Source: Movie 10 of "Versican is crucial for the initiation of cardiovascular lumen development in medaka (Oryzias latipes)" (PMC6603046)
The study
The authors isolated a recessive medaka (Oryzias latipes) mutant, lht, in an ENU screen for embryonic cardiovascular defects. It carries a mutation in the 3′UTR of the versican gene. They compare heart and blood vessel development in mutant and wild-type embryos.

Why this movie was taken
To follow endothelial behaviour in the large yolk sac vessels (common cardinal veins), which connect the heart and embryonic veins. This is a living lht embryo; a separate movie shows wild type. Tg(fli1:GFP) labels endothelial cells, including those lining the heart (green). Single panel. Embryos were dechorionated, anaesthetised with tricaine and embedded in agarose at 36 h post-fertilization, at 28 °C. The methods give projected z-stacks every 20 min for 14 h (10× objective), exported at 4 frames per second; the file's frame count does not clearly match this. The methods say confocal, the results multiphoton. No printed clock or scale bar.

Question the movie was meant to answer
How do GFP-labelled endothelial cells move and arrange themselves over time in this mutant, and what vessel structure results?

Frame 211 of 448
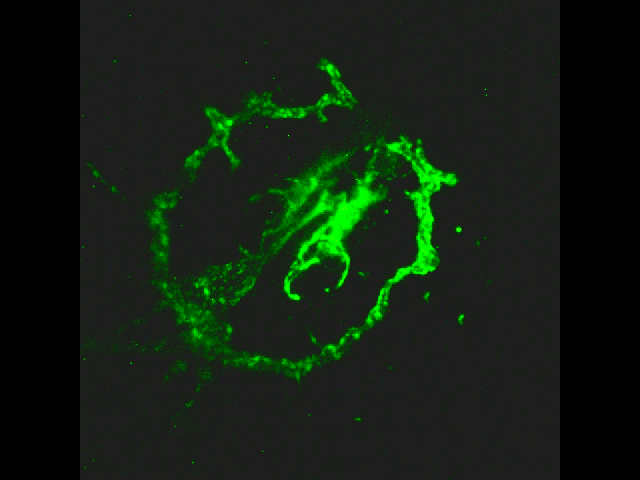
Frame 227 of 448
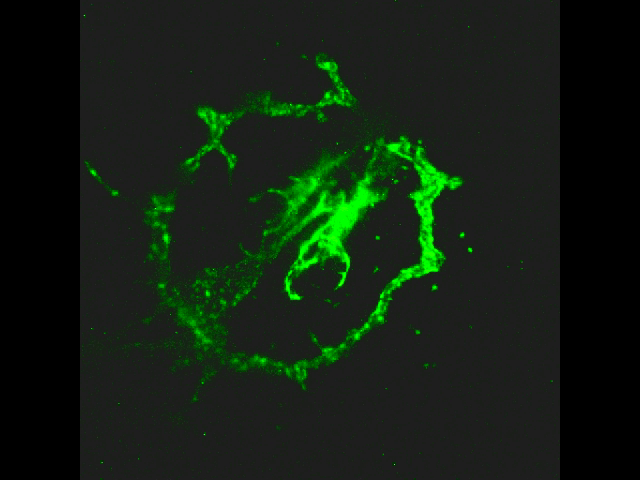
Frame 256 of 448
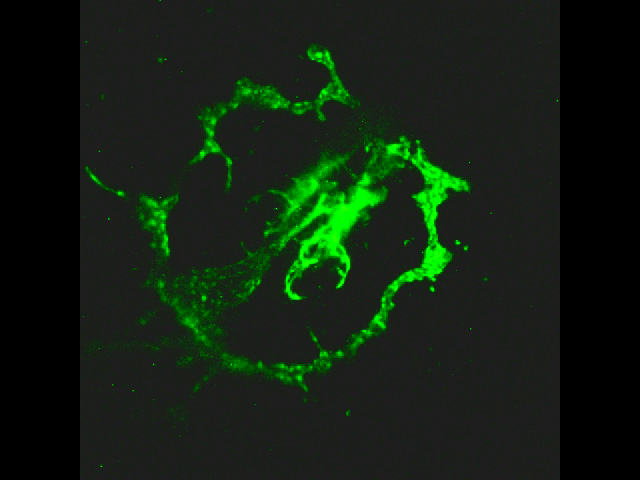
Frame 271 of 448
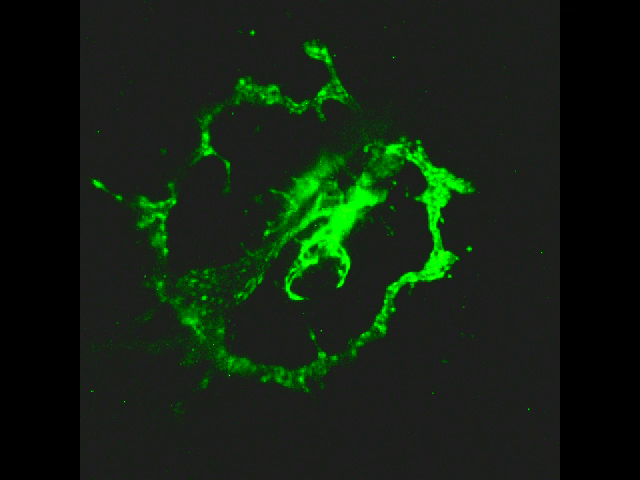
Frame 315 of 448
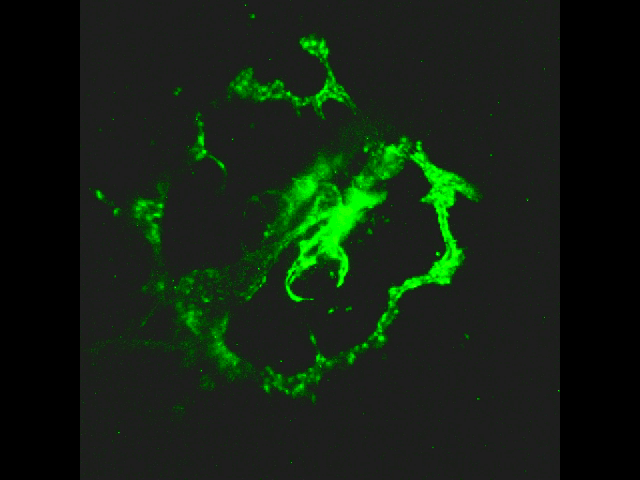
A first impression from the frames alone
Each vein appears to split mid-length into a brighter trunk-anchored group and a dimmer, beaded heart-side group. The notes treat the two sides as different outcomes (islands versus a held thread), but both weaken part-way along. Opposite the band, the lasting gap lies between the bright segments rooted at the trunk and a dim, beaded mesh nearer the heart. In the band, the thread forms between a thick, bright trunk-side segment and a dimmer, beaded row near the inflow. From about frame 196 the trunk-side portions look brighter on both sides. Inference: two endothelial populations, of different origin or differently anchored, may meet mid-vein and fail to stay joined, with one side simply further along. Known caveat: heart-side cells may look dimmer because they lie deeper on the curved yolk.

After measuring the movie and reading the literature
Mutant yolk veins thin and break repeatedly
In one versican-mutant medaka embryo both yolk veins thin out, and one breaks, at several changing places rather than at one boundary; the trunk side does look brighter, but imaging depth and display saturation can explain that without two kinds of vessel cell.

Three tests the two-population idea needs cannot be run here: lineage marking, depth correction and break mapping in many mutants. The test that could be run, whether each vein fails at one mid-length boundary, came out against it in 2 of 2 veins of the one embryo filmed.

The common cardinal veins run from the trunk round the head to the heart. In lht they have no lumen or flow. The file holds 30 real time points. Over t13-t29 the band lengthens from 381 to 537 pixels. A local-dip test finds none at t13-t21, one at t23 within the heart-side row, two at t25 and three at t29, including the mid-band thread. The same test finds none in 2 of 2 wild-type veins at 8 of 8 time points. The band never reaches background, so it is thinned, not shown broken.

The opposite wall does break. At a low threshold it separates at t14, and again at t19 inside the former trunk-side part. The island between shrinks, while a blurred segment appears and joins the trunk by t27-t28. At a higher threshold the first weak spot is already open at t11, and a gap near the second site is seen at t10, closes and reopens. Weak sites are thus several, and they open and close.

The brightness part of the observation stands as a trend. On this wall the trunk side is brighter at 20 of 20 time points, by 1.15 to 1.79 fold, including before the break; the ratio is smallest at t18, soon after it. This counts against my earlier view that the contrast came only late. It still does not identify cell types. The band's trunk side is clipped, and at t6 the heart side was clipped too. One of two wild-type veins dims towards the heart without local dips. Fig. S10H, apparently the same embryo displayed more gently, shows milder contrast, and Fig. 1J, another mutant, is irregular along both veins without a bright trunk half. Depth plus saturation is the likeliest cause, but is inferred. A thicker trunk-side segment ending at the thread late in the movie may be real clumping.

The paper reports branching without lumen and does not discuss breaks in the passages read. The nearest opened case is VE-cadherin loss in zebrafish, where the vein fails to join the heart. What is left as new is modest: the order of thinning and breaking in one embryo, part of which may be tissue leaving the imaged depth.

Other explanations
1. Two endothelial populations or anchorages meeting mid-vein: about 10%. For: persistent trunk-side brightness (20 of 20 time points), a recurring weak spot near the same angle on the opposite wall, and a thick segment ending at the band's thread. Against: several dips in 2 of 2 veins, a second break within the trunk part, the band's first local dip inside the heart-side row, brightness ratio smallest around the break, and Fig. 1J (another lht embryo) irregular along both veins without a bright trunk half. Needs photoconversion; untested.

2. Tissue leaving the imaged depth enlarges the left gap: about 40% as a contributor, 10% as the whole cause. For: a blurred segment appears at t22-t23 and joins the trunk piece; the WT upper vein fades at its heart end. Against: sharp thin processes border the gaps. Needs raw stacks.

3. Uneven cell clumping and retraction, with real differences in packing but no distinct populations: about 50% as a contributor, overlapping the best reading. For: clumps, beads and sprouts along both veins. Against: none measured; cell counts were not possible.

4. Bleaching or laser change: about 3%. Against: trunk side stays clipped and whole-image signal rises late.

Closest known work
PMC6603046 (source, opened): same mutant and veins, probably the same embryo; reports branching and no lumen. Left over: the order of thinning and breaks over time.

PMC2685470 (nearest other paper, opened by passages): VE-cadherin knockdown zebrafish. The common cardinal vein fails to connect to the endocardium, sinus venosus cells are few and strongly retracted, no circulation. Same: a cardinal vein that loses continuity without flow. Differs: break at the heart connection, junction gene, species; no serial mid-vein breaks in the passages read.

PMC8977097 (search entry only): the extracellular protein Svep1 and flow stabilise vessel connections in zebrafish trunk vessels; different vessels.
PMC4401649 (search entry only): normal pruning by lumen collapse and contact resolution; different vessel.

Five searches plus one on inflow lineage found no report of two endothelial groups meeting mid-vein; searches cover titles and abstracts only.

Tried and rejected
My first claim that the opposite wall had no step when it broke was wrong: it compared the trunk piece with the brightest heart-side island only. The area-weighted test gives the trunk side brighter at 20 of 20 time points. My claim of a wild-type-like gradient holds for 1 of 2 WT veins. Break times depend on threshold. Ridge tracing across the late left gap failed by crossing empty yolk, so component lists were used there. The head/heart depth control was mixed and clipped, with some late bins including heart. Movies 6 and 3 are fixed-focus and unsuitable for intensity along a vein. Depth correction is impossible from projections.

